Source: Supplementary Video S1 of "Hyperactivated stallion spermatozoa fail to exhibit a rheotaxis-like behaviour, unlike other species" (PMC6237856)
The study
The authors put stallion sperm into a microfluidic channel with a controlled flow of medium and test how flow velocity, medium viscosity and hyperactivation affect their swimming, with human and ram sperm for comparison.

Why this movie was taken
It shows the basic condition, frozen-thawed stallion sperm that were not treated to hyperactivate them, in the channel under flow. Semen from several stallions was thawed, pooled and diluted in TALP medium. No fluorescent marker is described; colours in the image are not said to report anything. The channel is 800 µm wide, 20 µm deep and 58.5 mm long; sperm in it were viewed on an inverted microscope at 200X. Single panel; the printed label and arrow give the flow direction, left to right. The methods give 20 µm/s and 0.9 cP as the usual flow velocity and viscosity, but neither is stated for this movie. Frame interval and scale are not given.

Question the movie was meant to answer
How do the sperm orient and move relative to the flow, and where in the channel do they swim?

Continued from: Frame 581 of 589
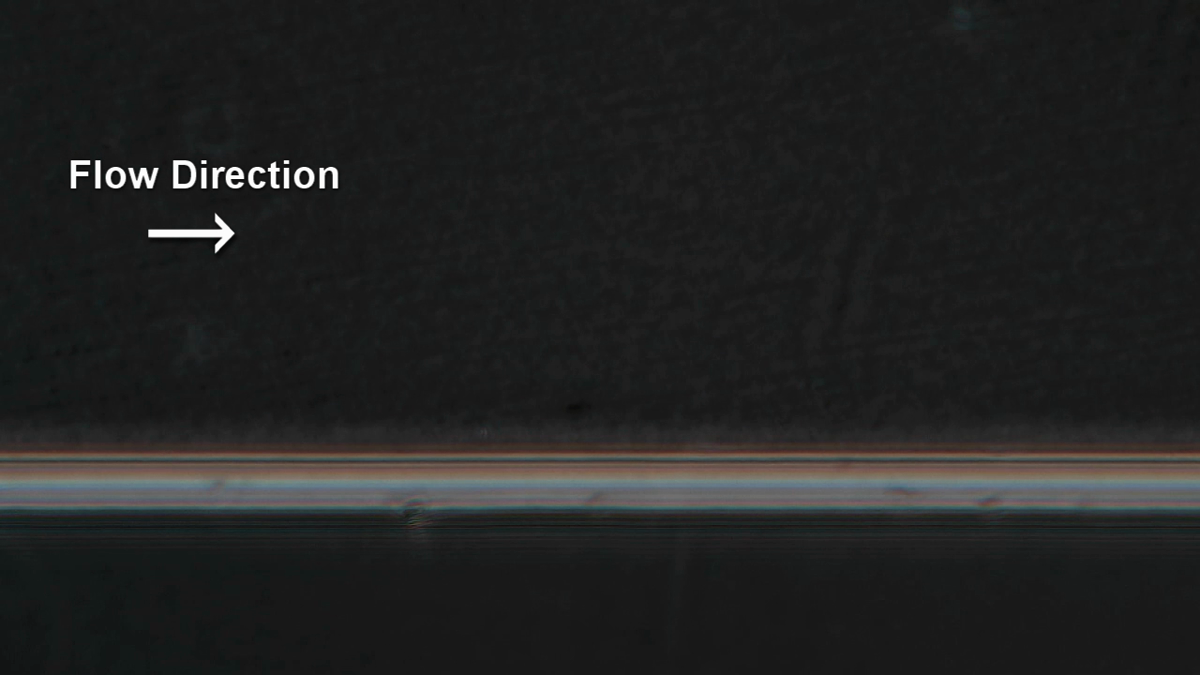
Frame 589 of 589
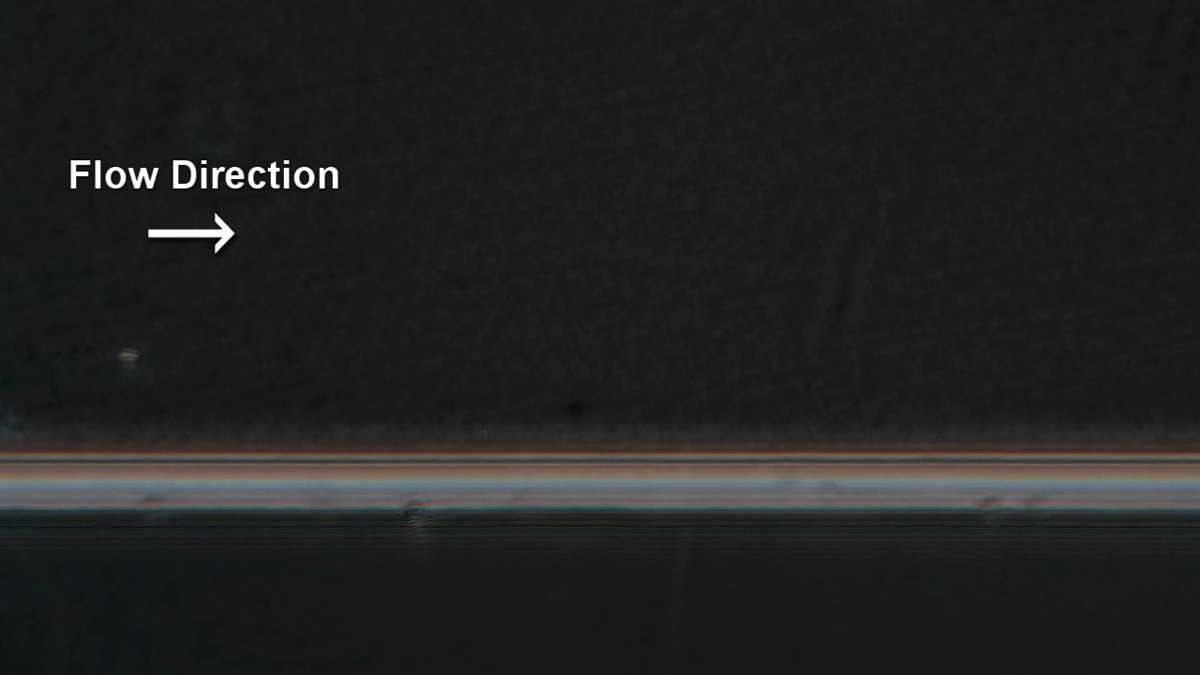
The movie ends with most sperm still swimming upstream, both in the lumen and along the side wall. The middle swimmer's head sharpens with a long, thin, dark tail trailing downstream, one of the clearest views of the rheotactic posture. Its slight wallward drift follows the tilt of this head-to-tail axis, so small changes in heading probably steer it. It then blurs and flashes again, consistent with rolling or a depth change. The newest cell leaves on its outward course, and the sperm that let go of the wall runs upstream just beside it.

Several band sperm match the middle swimmer's pace. The most upstream one crosses toward the band's outer edge without slowing, and a lumen-side mark shifts deeper into the band, so cells also change position within the wall region. A faint mark emerges upstream of the stuck sperm, moving against the flow, and meets the reversed sperm, which is still going downstream. Another sperm reaches the downstream fixed mark; both stationary cells or marks hold.

In the last two frames a sperm enters across the upstream edge beside the wall, so it too is briefly moving downstream, though its later course is unknown. Overall, this movie shows a strong but not absolute upstream bias with reversible wall following.

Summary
Each sperm's dynein-driven flagellum must push it faster than the opposing medium to gain ground. Tiny particles carried along the arrow at frames 1–65 and 92–155 confirm the flow, and nearly all sperm move against it. Lumen swimmers would need roughly 125–210 frames to cross the field, the faster wall cells 80–135. Wall occupancy is an exchange. Cells arrive from the lumen at about frames 90, 188 and 532, and others lift off at about 210, 230 and 574; one stayed about 40 frames. Some wall cells halt for 20–65 frames and resume (148–213, 203–222, 438–500), and one stops at about 492 and does not move again. Two sperm break the upstream rule for many frames. One crosses the lumen broadside, sliding downstream, until it meets the wall (212–256). Another, with reversed slant, travels downstream along the wall from about 533 to the end; a third enters from upstream in the last two frames.

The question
Sperm orient and move mainly against the flow: where head and tail can be told apart in upstream swimmers (for example frames 60, 87, 92, 173, 337 and 584), the head leads and the tail trails downstream. They swim along the side wall and in the lumen, with traffic both ways. A probable turn into the current is seen once, at the wall at the edge of view (250–264). It fits the known mechanism, in which shear swings the tail downstream (PMC4804285), but shear itself is not seen. The persistent wall stream fits wall and corner following known in bull sperm (PMC4876399), but only one side wall is in view and cells were not counted per area, so preference is unproven. Depth is unknown. This movie has no flow-off period. In the paper's static clip of untreated frozen-thawed sperm, about as many cells moved one way as the other along the image, whereas procaine-treated sperm in the channel went downstream. That supports a role for flow and for progressive beating, though conditions may differ.

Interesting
First, stopping at the wall takes two forms. The cell halted at 438–500 keeps wriggling and later leaves, whereas the one that stops at about 492, just after travelling in contact with another cell, shows no detectable motion. The long-fixed mark downstream changes faintly at its own position, so it is probably an attached, weakly beating sperm rather than a defect. Confidence is moderate. Viability staining and a non-stick coating would test it.

Second, the sperm that came in broadside turned upstream only on reaching the wall, while the reversed sperm stayed reversed along the wall for over 50 frames. Contact may help turning but does not guarantee it. This rests on single cells; flow reversal with high-speed imaging of many turns would test it.

Third, the fastest upstream cells run near the band's outer edge, up to about twice the typical lumen speed. A corner with slow flow is the likely reason, but this is a guess. Imaging the channel in cross-section with tracer beads would show flow and cell position together.

